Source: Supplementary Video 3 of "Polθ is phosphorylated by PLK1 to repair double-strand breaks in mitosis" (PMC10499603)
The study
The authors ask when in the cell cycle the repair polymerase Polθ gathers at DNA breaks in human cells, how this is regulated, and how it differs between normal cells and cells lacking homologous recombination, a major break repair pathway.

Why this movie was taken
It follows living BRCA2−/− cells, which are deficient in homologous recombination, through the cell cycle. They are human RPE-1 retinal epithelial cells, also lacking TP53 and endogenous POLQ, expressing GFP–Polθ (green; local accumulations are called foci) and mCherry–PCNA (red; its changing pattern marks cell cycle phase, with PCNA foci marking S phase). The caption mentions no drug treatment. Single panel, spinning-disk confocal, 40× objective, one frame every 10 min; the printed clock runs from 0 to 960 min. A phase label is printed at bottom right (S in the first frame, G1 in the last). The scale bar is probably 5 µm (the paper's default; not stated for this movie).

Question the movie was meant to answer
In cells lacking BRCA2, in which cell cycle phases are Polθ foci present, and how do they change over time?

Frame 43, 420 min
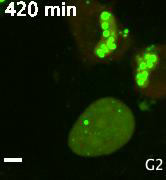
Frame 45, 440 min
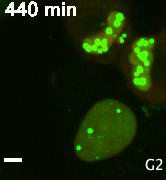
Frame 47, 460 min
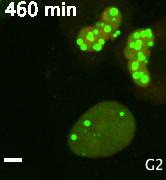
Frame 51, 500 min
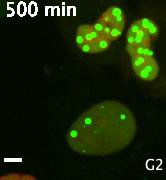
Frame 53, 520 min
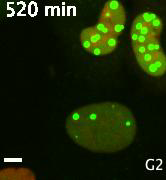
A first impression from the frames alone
Three foci draw down the nuclear Polθ pool while minor points fade, like competition for limited material. Seen: from 420 to 570 min diffuse Polθ falls by about a third with PCNA level and even. A few foci become large and round, and several central points never enlarge and disappear. Inference: a handful of break ends should need few polymerase molecules, so foci that noticeably deplete the pool suggest multimolecular assemblies that grow at the expense of smaller ones. This is ripening-like behaviour, perhaps seeded at lesions. It matters because focus size or count would then not report break number. Polθ degradation and saturated focus brightness limit the mass balance.

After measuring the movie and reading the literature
A few repair bodies may drain nuclear Polθ
In two filmed cells lacking BRCA2, the free repair enzyme Polθ in the nucleus dropped by about a third while a few bright bodies grew, and in three of their four daughter nuclei it rose again as the bodies dissolved.

What cannot be tested comes first. The bodies are clipped in these 8-bit movies, so whether the lost diffuse Polθ is all inside them is unknown; visible focus signal accounts for only 5-26% of the change in 5 of 5 events. No bleaching, ablation or mutant test of condensates or ripening is available.

What is seen is robust. In the tracked BRCA2-deficient nucleus, diffuse GFP-Polθ rises through S and G2 from 50 to 72, then falls to 47-48 over about two hours as a few foci become large and round. PCNA in the same pixels barely moves, 39 to 37. Some small points fade, but not all. The drop is present in 2 of 2 tracked BRCA2-deficient mothers: in Video 5 it is 126 to 81 with PCNA unchanged. Videos 2 and 6, without large G2 bodies, lack it; Video 4 is confounded.

The strongest support for sequestration is return of the pool in 3 of 4 daughters. In Video 5 the right daughter recovers first and the left about an hour later, each as its own body dissolves. In Video 3 the right recovers while the left, keeping a large body, does not. Such sister-specific timing argues against bleaching and against degradation as the sole cause. I infer storage and return at about 75%, for these cells only.

Several measurements go the other way. Foci begin to grow without a fall (Video 3 f40-43; Video 5 f8-11). Partial dissolution sometimes returns little (Video 3 f55-59; Video 5 left f33-36). Frame-to-frame correlation in G1 is weak. Four daughters in Videos 2 and 6, with smaller bodies, show no recovery beyond PCNA. Import and growth also raise G1 signal.

Ripening is weaker still. In G2 the two largest bodies grow together, and CDK1- or PLK1-dependent recruitment is a simpler trigger. One of four daughters shows a survivor gaining about a quarter in clipped signal as three smaller bodies vanish in size order, with a weaker echo in its sister; in Video 5 left the survivor does not grow.

The source's Fig. 1c displays the same dimming, with no comment found by keyword search; Extended Data Fig. 2 was not opened. Polθ droplets and gel-like multimers are known in vitro. What is left as new is a measured, apparently reversible drawdown in living cells, in a CAG-driven line. Unsaturated z-stacks would settle it.

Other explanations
(1) Ripening or competition between bodies (about 20%; compatible with sequestration). For: 1 of 4 BRCA2-/- daughters clearly, Video 3 left: three smaller foci vanish in size order (f82: 4,040, 4,662, 4,980) while the survivor gains about 25% clipped signal (5,676 to about 7,000) and bright area goes 19 to 32 px; Spearman -0.85, n=13 autocorrelated frames; weaker echo in its sister (5,493 to 6,470 while the partner falls 6,404 to 4,186). Against: survivor saturated; size order also expected if small lesions resolve first; in G2 the two largest grow together and some small points persist; in Video 3 f55-59 two foci shrink while the largest barely changes (5,972 to 6,225); in Video 5 left the survivor does not grow as its partner vanishes. Half-focus bleaching, ablation and mutants cannot be run here. (2) Cell-cycle degradation or other loss of Polθ as sole cause (about 15%); fits the mass shortfall and the flat f55-59, but not the sister-specific recovery. (3) Post-mitotic import and nuclear growth as the cause of G1 recovery: real confound, since PCNA totals also rise; it does not explain the 60 min sister offset. (4) Bleaching, drift, defocus (under 5%): PCNA steady. (5) Many copies bound on resected DNA instead of a condensate: untested, not separable. (6) CAG-driven overexpression exaggerating body size: untested.

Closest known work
Nearest opened paper: the source, PMC10499603 (keyword passages): same foci and G1 bodies; Fig. 1c shows the dimming without measuring it. PMC11236980 (passages opened): PARP1 and NAD+ form droplets with DNA and Polθ polymerase domain in vitro, reversed by PARG; no live pool depletion in the passages read. PMC6764996 (passages opened): purified Polθ multimers and gel-like complexes in vitro. Search results only, not opened: PMC4206297 (diffuse 53BP1 lost after irradiation except at damage sites, attributed to degradation), PMC7924958 and PMC7000754 (yeast Rad52 foci as compartments or droplets), PMC13643503 (BRD4 condensate size control). Left as new: measured drop in the diffuse pool and its sister-specific return in living cells.

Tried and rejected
First segmentation merged the nucleus with text or neighbours, replaced. Gaussian fits to clipped foci gave peaks of mostly 300-600 and double-counted peaks, so were not used as mass. Spot tracking of Video 5 in G2 picked up printed text; only whole-nucleus values used. Falling displayed total GFP was not taken as refutation because foci are clipped. Prophase rise (46 to 60, f58-62) set aside: the nucleus shrinks and the envelope then breaks down. Several G1 frames of Video 3 merged the two daughters and were not used for sister comparison. Neighbouring bright cells in Video 3 not used: clipped and cut by text or the frame edge. Corrected since the first version: the mass shortfall range was given as 8-26%; the two measures are 5-19% and 9-26%.

